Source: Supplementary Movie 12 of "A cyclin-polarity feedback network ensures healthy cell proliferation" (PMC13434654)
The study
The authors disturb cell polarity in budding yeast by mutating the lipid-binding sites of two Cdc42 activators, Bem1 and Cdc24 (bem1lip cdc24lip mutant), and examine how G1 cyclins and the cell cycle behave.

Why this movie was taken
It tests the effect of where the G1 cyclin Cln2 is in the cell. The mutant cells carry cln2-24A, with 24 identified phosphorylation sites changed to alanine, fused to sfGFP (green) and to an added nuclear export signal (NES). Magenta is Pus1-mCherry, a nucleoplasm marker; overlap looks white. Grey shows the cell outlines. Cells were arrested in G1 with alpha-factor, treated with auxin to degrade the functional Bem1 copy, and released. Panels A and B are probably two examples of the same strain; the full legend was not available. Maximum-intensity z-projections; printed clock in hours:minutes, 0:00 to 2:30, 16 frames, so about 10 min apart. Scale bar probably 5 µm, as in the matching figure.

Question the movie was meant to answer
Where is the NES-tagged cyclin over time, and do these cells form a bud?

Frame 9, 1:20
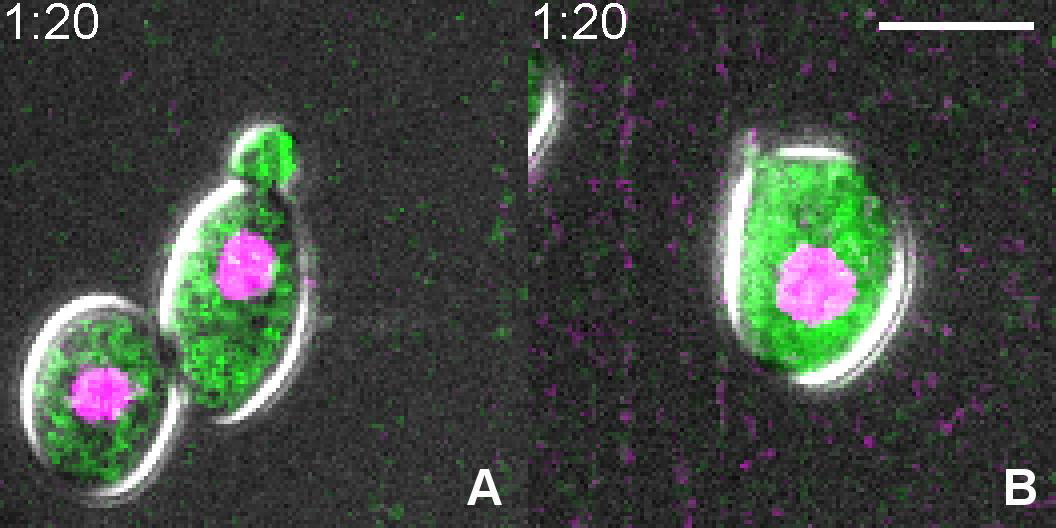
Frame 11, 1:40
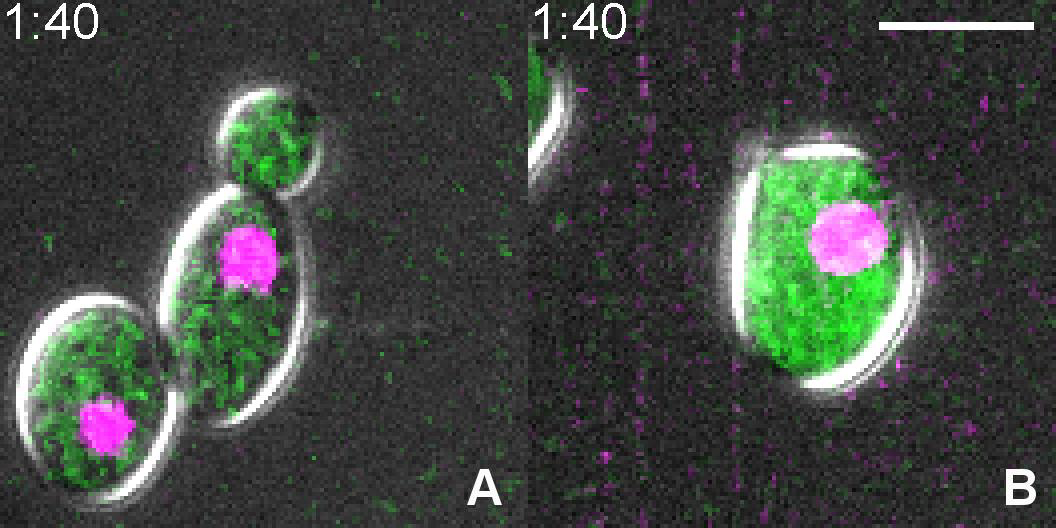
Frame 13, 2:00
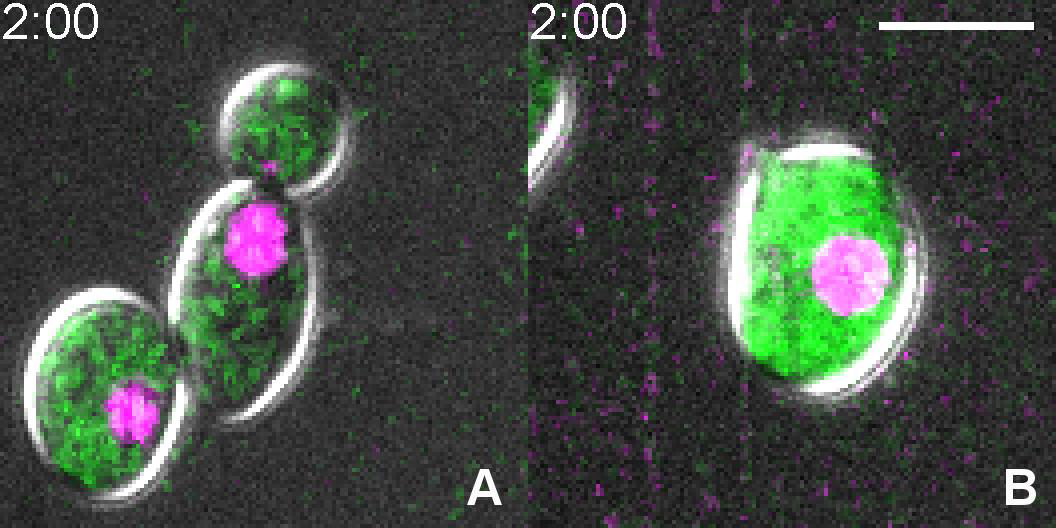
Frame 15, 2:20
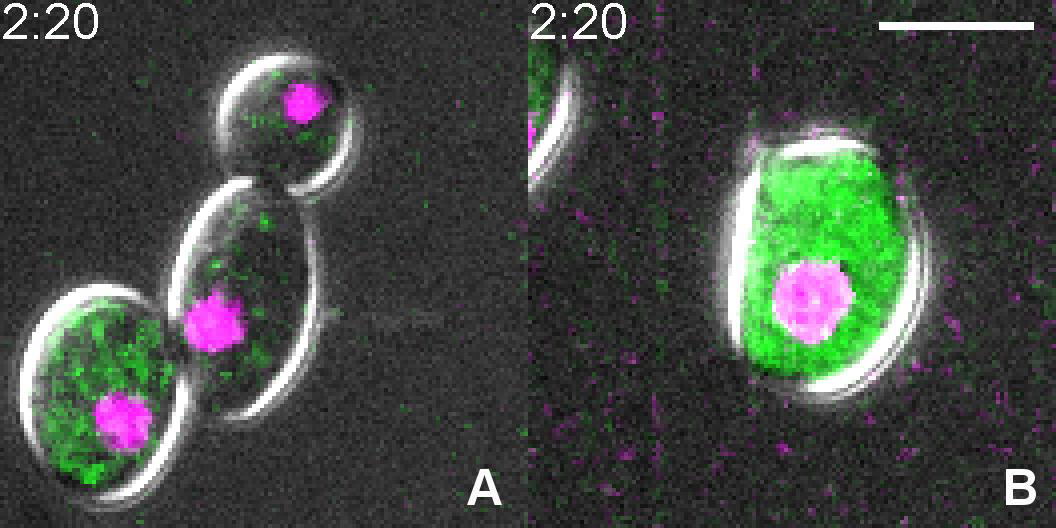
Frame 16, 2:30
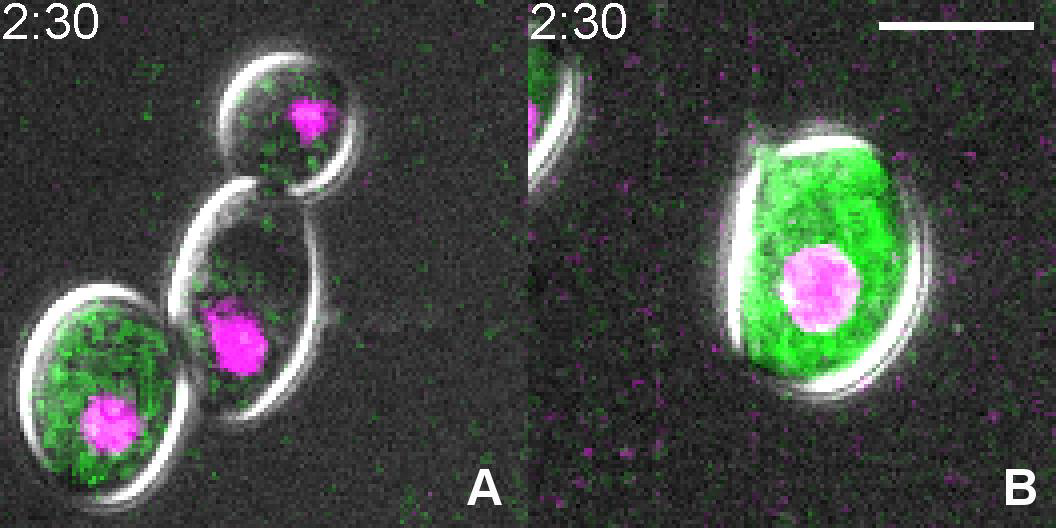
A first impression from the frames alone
Cln2-24A-NES is cleared from the budded cell despite 24 removed phosphosites, while the touching budless cell keeps it. Seen: the mother's signal is roughly halved by 1:40, and by 2:20 only a faint remnant is left in mother and bud, around nuclear separation. The adjacent budless cell keeps its signal in the same field, so general bleaching or focus loss is unlikely. The bud barely grows from 2:00 to 2:30, so dilution cannot explain the late loss. Established: Cln2 phosphorylation promotes SCF-Grr1 destruction, and CLN2 transcription falls after G1. Inference: the 24A protein still turns over by a route that does not need these sites, or export exposes it to cytoplasmic degradation. Fall-off follows cell-cycle stage rather than time since release.

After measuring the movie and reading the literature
Budded cell loses its cyclin on schedule
One budded yeast cell loses its altered start-of-cycle protein Cln2 while two budless cells in the same movie gain it, which needs no special explanation because the paper shows that this altered form is still short-lived.

The key test, a shut-off chase of Cln2-24A-NES in the polarity mutant, was not done by the authors and cannot be done from a movie. The mechanism in this cell is therefore inferred.

What is seen is solid but small. One of one budded 24A-NES cell loses its green signal; two of two budless ones do not. The budded mother falls from 84 units at 1:20 to 40 at 1:40 and 11 at 2:20, and its bud dims too. Across 60 shifted and resized outlines the mother ends at 0.12 of its earlier level and the touching neighbour at 1.18. Bud growth would dilute the protein by only a quarter, and edges stay sharp. Bleaching, focus loss and dilution are poor explanations. The movie is a display-scaled maximum projection, so the final values are uncertain.

The surprise rested on the idea that removing 24 phosphosites should stabilise Cln2. The paper shows otherwise. Only two of the sites are degradation-linked Cdk sites, whereas the stable 4T3S form lacks seven. In BEM1 cells the half-lives of Cln2, 24A and 24D were 15, 9 and 18 minutes, not significantly different. The reader's inference that 24A still turns over is right, and already measured.

The inference that export causes the destruction is not supported as the main cause: both budless cells carry the same export signal and do not lose the protein. Published chimeras show that the Cln2 export signal lowers stability (PMC5221467), so a contribution remains possible.

The best reading is that CLN2 synthesis falls as the budded cell progresses and a short-lived protein decays. Movie 10B, with unmutated Cln2, behaves alike, with an apparent half-life of about 20 minutes, and the authors describe that loss. Figure 5c prints the present cell, fading included.

Several measurements warn against a budding rule. An unbudded 24A cell without the export signal also loses fluorescence (Movie 11A), and an unbudded mutant cell declines late (Movie 10C). In Movies 13 and 14 transcription is shut off, so budless cells fall too and these movies cannot test budding. The 4T3S cell in Movie 14A persists but also halves from its peak, although Supplementary Fig. 12b shows it stable to about 65 minutes.

A faster second step at nuclear division is possible, but it is one cell and three frames. The observation is confirmed, ordinary, and in the source paper.

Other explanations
(1) Bleaching, focus loss or redistribution, about 2%: neighbour does not fall in the same field, edges stay sharp, mother and bud both dim. No raw stack to exclude it fully. (2) Dilution alone, <1%: gives 0.75, observed concentration 0.11. (3) NES exposes 24A to faster cytoplasmic destruction as the main cause, about 5%: PMC5221467 finds that the Cln2 export signal lowers cyclin stability, so a contribution is possible; against, 2 of 2 budless NES cells hold or gain signal, and 24A without NES falls too. (4) A degradation route independent of phosphorylation, about 3%: not needed, since 24A phosphorylation is reduced but not eliminated and most degron sites remain; untested. (5) An added step of destruction at nuclear division, about 5%: estimated total flat 1:40-2:00, then halving per about 11.5 min, one cell, three frames, possible display cutoff.

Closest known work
Nearest: the source paper PMC13434654 (opened): same cell printed in Fig. 5c, same post-bud loss with unmutated Cln2, 24A half-life measured. Left as new: only the numerical trace of one 24A-NES cell and its neighbour. Nearest outside paper: PMC5221467 (passages opened): Cln2 export signal gives less stable cyclins, forced nuclear Cln2 is more stable; cycloheximide chase of chimeras, not 24A, not single cells. PMC3405998 (passages opened): cytoplasmic Cln2 degraded through Grr1, 4T3S binds neither Grr1 nor Cdc4; no budding-linked imaging. PMC2797597: abstract only, Start feedback.

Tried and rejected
Bleaching, drift, dilution, repeated frames, transfer into bud or nucleus: none explains the loss. 'Surprising despite removed phosphosites': rejected, 24A is not stabilised. 'Loss needs budding': rejected as a rule, unbudded 24A in Movie 11A goes 122 at 0:40 to 40 at 1:20, and Movie 10C falls late. My earlier use of Movie 13A as a repeat is withdrawn: MET25 shut-off makes unbudded 13B and 13C fall too. My earlier use of 14A as a stable control is narrowed: its whole-mother signal rises from 34 to 104 at 0:40, then drops to 47 at 2:00, so it persists but does decline; the ROI is approximate and includes the nucleus. Literature searches gave nothing closer.

